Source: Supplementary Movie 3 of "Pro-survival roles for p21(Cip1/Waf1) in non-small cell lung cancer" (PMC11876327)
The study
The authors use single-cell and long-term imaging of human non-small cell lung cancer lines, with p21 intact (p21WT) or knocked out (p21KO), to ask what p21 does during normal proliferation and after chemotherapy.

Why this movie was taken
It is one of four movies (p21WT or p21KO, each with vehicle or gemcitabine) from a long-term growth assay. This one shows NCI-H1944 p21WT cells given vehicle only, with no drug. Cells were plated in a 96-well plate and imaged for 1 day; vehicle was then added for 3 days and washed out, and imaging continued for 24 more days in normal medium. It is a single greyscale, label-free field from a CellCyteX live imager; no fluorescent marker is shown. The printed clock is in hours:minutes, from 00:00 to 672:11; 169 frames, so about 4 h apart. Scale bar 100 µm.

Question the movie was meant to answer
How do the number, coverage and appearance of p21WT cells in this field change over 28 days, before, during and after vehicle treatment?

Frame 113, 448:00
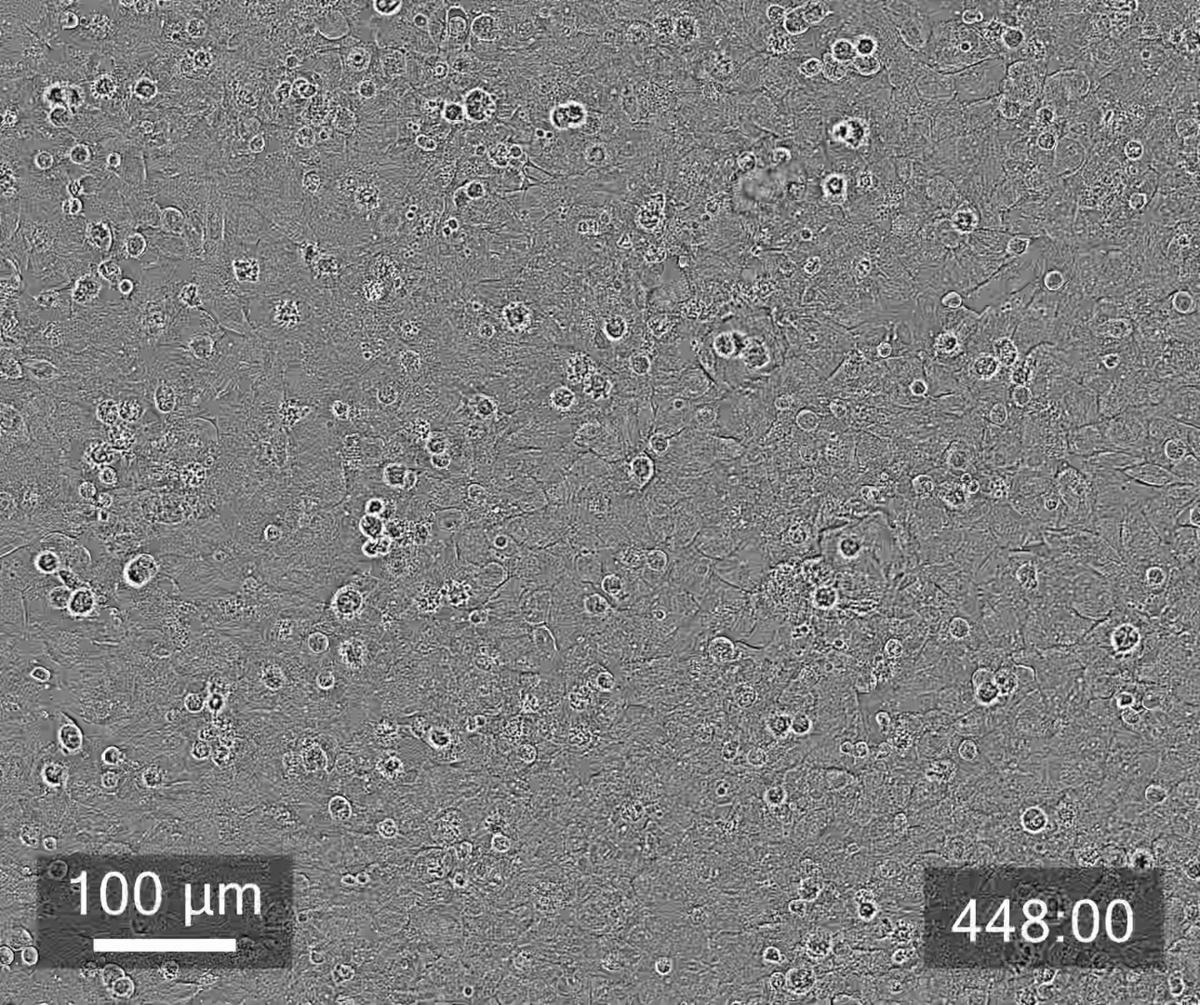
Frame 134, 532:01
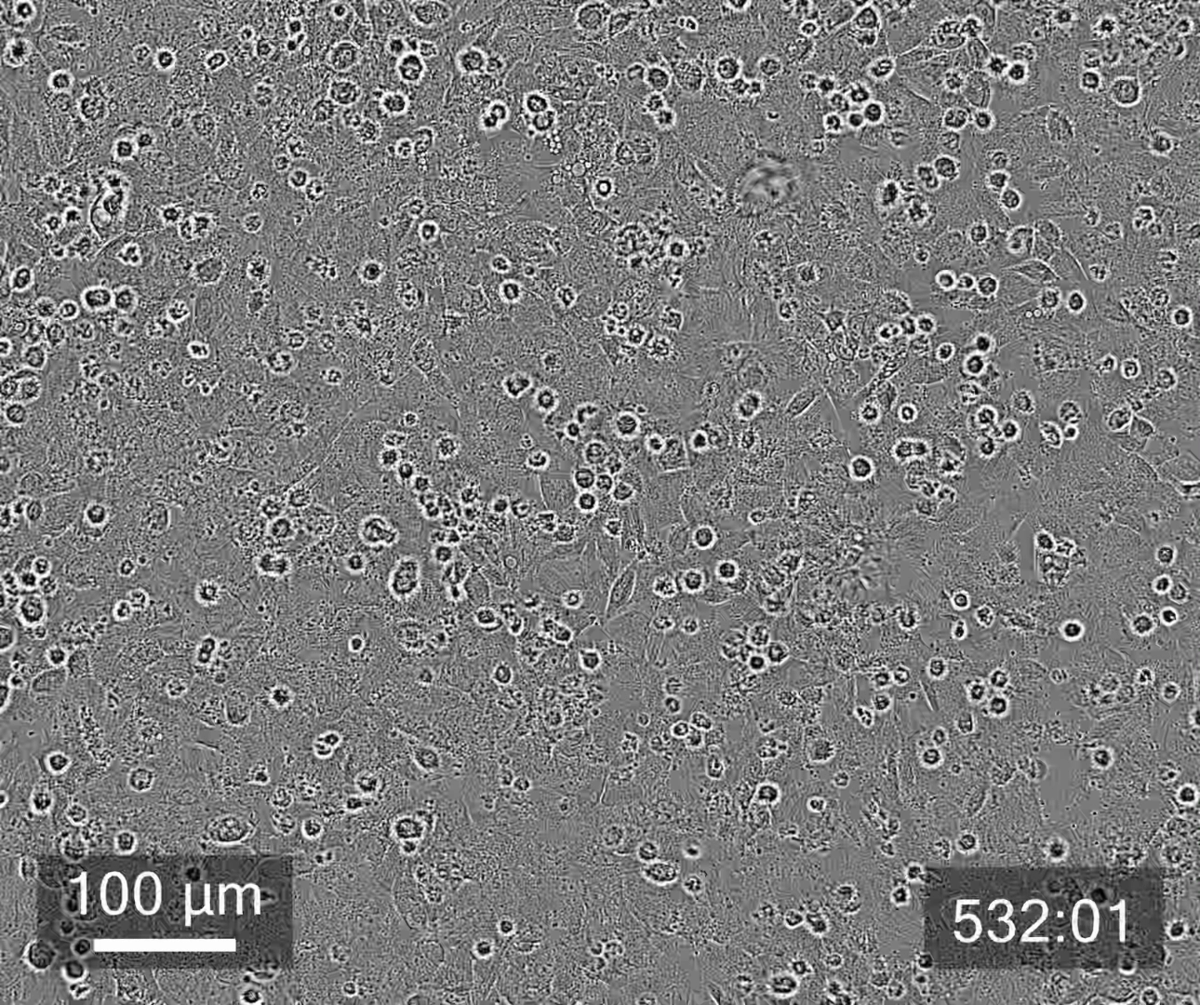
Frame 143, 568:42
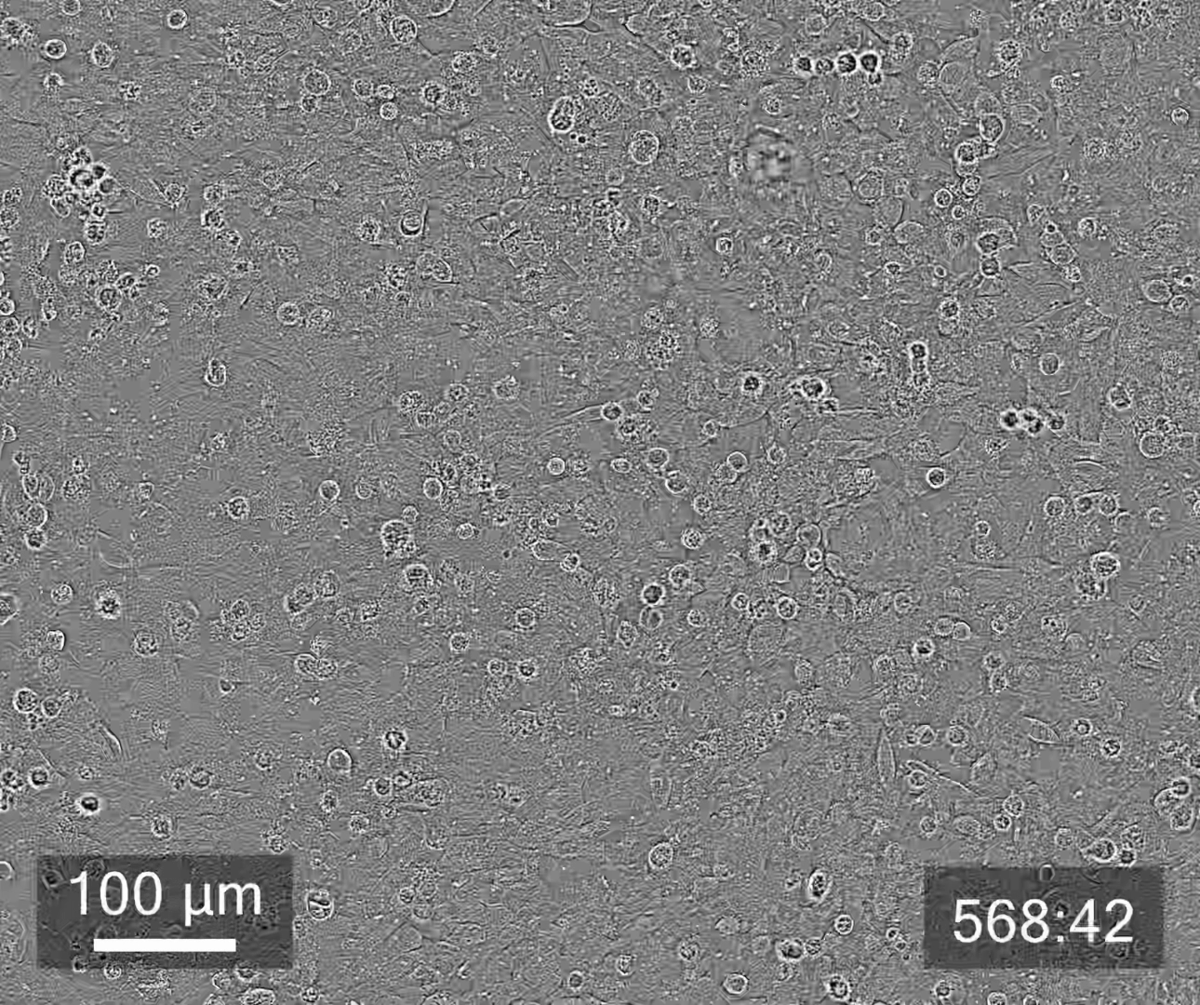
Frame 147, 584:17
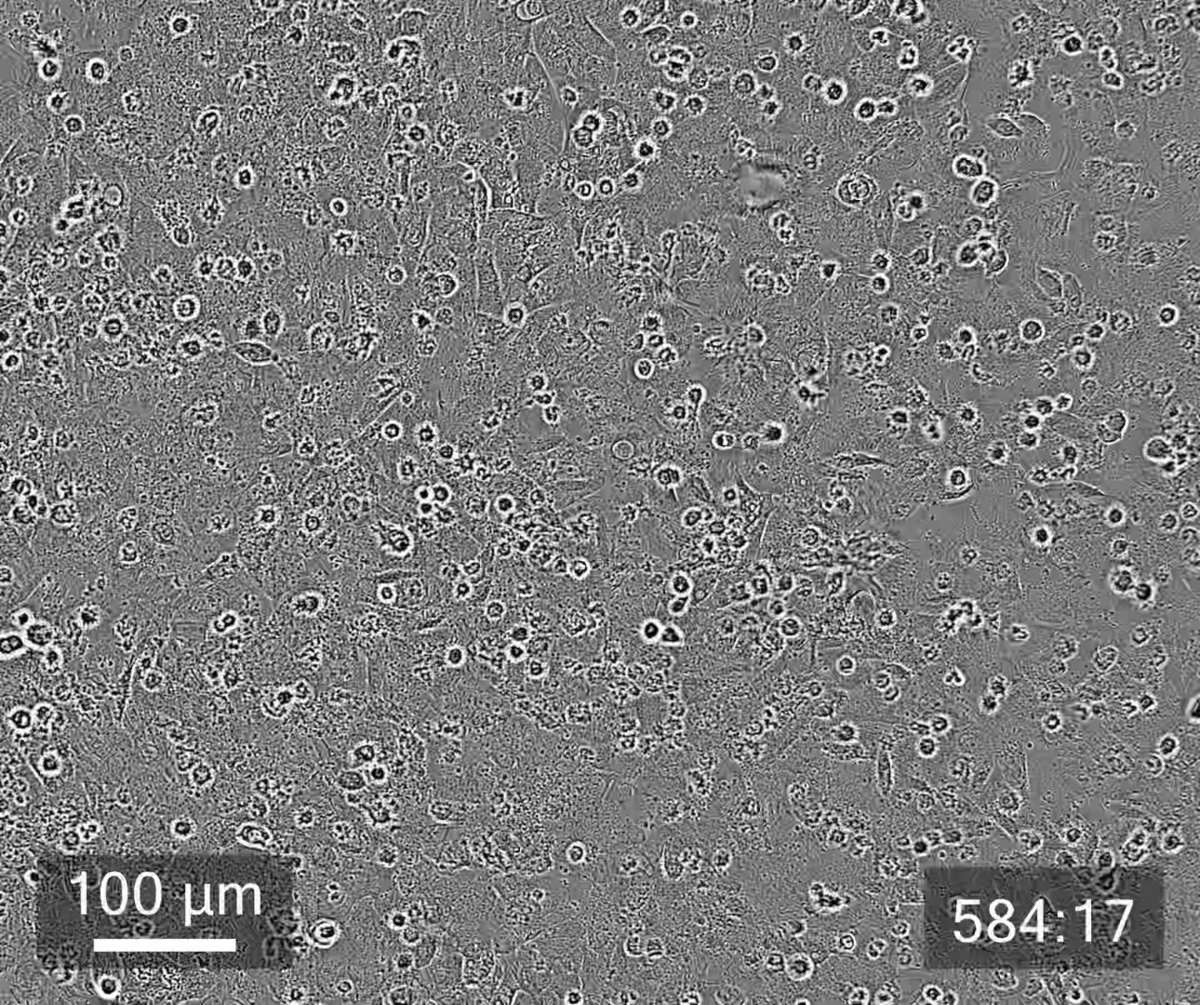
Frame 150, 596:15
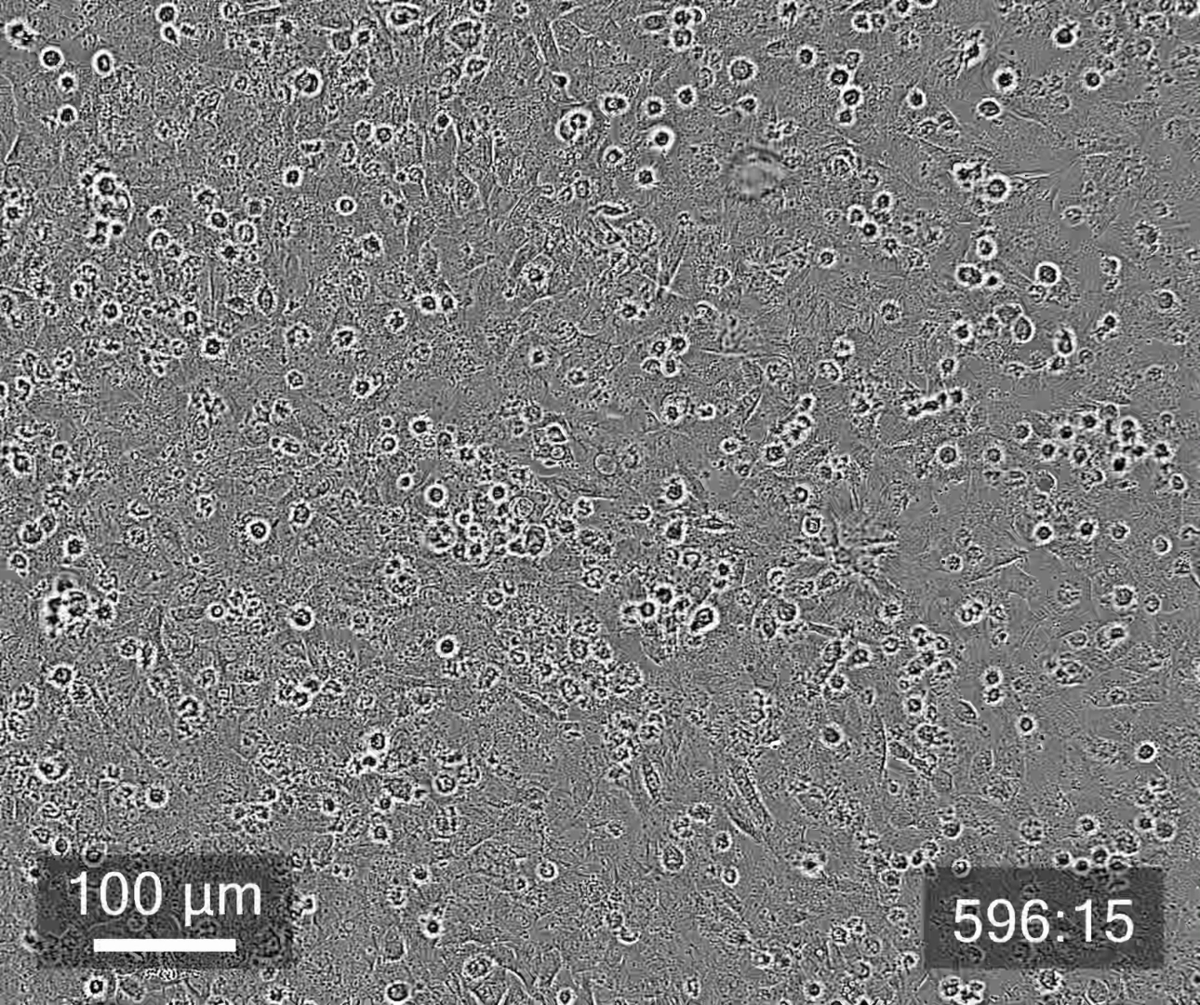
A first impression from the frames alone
A raised or contractile focus forms in the sheet and lasts for more than a week. Frames: at 440:00-460:01 the focal plane that favours fine lines shows folds and a polygonal or ring-like outline around a smooth patch. When focus returns, a blurred starburst with radial spokes lies at about the same place (480:01, 516:01, 532:01-536:03, 584:17-600:14). Overlying round cells partly hide it at 612:12-620:11. Long straight processes run beside or into it at 612:12 and 628:12-632:11, and crossing processes are exposed at 640:10. Inference: if all these views show one structure, it lasts about 200 h while loose cells around it are exchanged within hours. Its blur next to sharp neighbours suggests that it sits above the sheet. Two readings differ in mechanism: a contractile node gathering stretched cells and matrix around it, or a dome (cells lifted by pumped fluid) that sags and wrinkles. Epithelial cultures are known to form domes; this movie does not show fluid transport. The notes treat the starburst only as a stable group and do not link it to the earlier folds.

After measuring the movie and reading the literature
Starburst in cell sheet may be plate dirt
A blurred starburst sits at one spot in the cell sheet for about nine days, but a similar blurred blot appears and vanishes at nearly the same times in one nearly cell-free sister movie, so dirt or residue on the plate is more likely than a dome or contracting knot, though this was not tested directly.

What could not be tested comes first: there is no z-stack, plate-bottom view or handling log, so neither dome, tension nor dirt is proved.

The first reader's picture holds. In the p21-intact vehicle field one starburst, about 70 µm wide, keeps its place in the sheet. After alignment, a fold ring is seen there in 7 of 7 low-focus frames and radial spokes in frames between them. Radial streaking exceeds the 90th percentile of random places in 3 of 111 frames before it, 32 of 52 during it, and 1 of 6 after. Nothing marks the site when the plate was nearly bare. It is visible for about 216 h.

Alone, this would suit a fluid dome, known in confluent epithelial sheets at about this size, or a contracting knot.

The sister wells make that less likely. In the p21-knockout gemcitabine well the sheet has died. There a granular ring of similar width appears between frames 108 and 109 (1.2 to 4.1) and disappears between 163 and 164 (8.9 to 2.0), and a second patch steps with it. The starburst is first seen at 109-110 and is gone at 164. A focus made by a cell sheet should not have a twin where no sheet remains. In the p21-intact gemcitabine well a second starburst vanishes at 163-164 together with an arc that had crossed bare plate, and streaks lie along that arc too. Spokes therefore need no tension; I infer that a deposit bends or blurs the sheet's image.

The match is not general. Both ends fit in only 1 of 3 sister movies. The p21-intact gemcitabine patch starts later (about 111-118), leaves a compact spot, and shows no clean measured drop. The knockout vehicle patch starts at about 108-109 by eye but leaves a ring at 164 and streaks at 166. The starburst's score reaches 90 only at frame 114, and focus changes at 164, so its timing is partly by eye. The nearly cell-free field shows no spokes. Its frame correlation does not mark a handling event at 109, and the low at 164 is no lower in practice than at 153-154. Most awkward, the fold ring is sharp and changes outline in frames 113, 116 and 146: cells may truly be folded there.

I therefore put plate material at about 65%, a dome at 16%, a deposit with real folding at 10%, a contractile node at 6%. Fig. 6 and the supplementary text do not report the structure; supplementary figure images were unavailable. Nothing new is established.

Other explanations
1. Fluid dome or local lifting of the sheet, about 16%. For: rim sharp at one focus and blurred crowded centre at another (7 of 7 low-focus frames show a ring by eye); width is near the 95 µm circles used to seed domes. Against: similar patch, similar start and end, in nearly cell-free S6. Fluid pumping and height were not tested.
2. Real deposit or bump with true folding of cells over it, about 10%. Explains the sharp changing rim and the S6 timing together; needs z-stacks.
3. Contractile node, about 6%. For: spokes, long processes at 612-640 h. Against: the processes change between 4 h frames; inward motion was not measured; spoke-like streaks also lie beside plate smears.
4. Chance pile of round cells, about 3%. Against: fixed place over about 50 frames while round cells exchange.

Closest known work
Nearest opened: PMC10690596 (passages read), epithelial domes in confluent sheets, on 95 µm non-adhesive circles. Same: size range and confluence. Differs: domes there were measured by height, while ours has no height data and shares timing with a nearly cell-free field. Not opened, abstract openings only: PMC7714076 (spontaneous domes in colorectal RCM-1 cells) and PMC11972447 (meniscus refraction in microtitre plates). What is left as new: nothing established; at most an unconfirmed local example of a dome in NCI-H1944. Three literature searches found no paper on this exact deposit artefact.

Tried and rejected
Phase correlation disagreed between tiles and left a roughly 30 px offset of the mark at 139-142, so frames were aligned on the mark. First radial-score run returned nothing; rerun at half resolution. The score failed to pick out S4 or S5 patches (largest clusters 3-4 frames), so those are by eye. Fine-texture loss was too noisy to date onset or end (0.83-1.18 of surroundings in S3 frames 106-117; 1.24 at 163). Smoothest-point test inconclusive in 4 of 7 low-focus frames. S4 box traces are crossed by cells and show no clean step. S6 frame correlation does not date handling. The older S3 mark looks present from frame 1 by eye but was not tracked through the early frames. Lower-left folds in S5 are separate and transient.

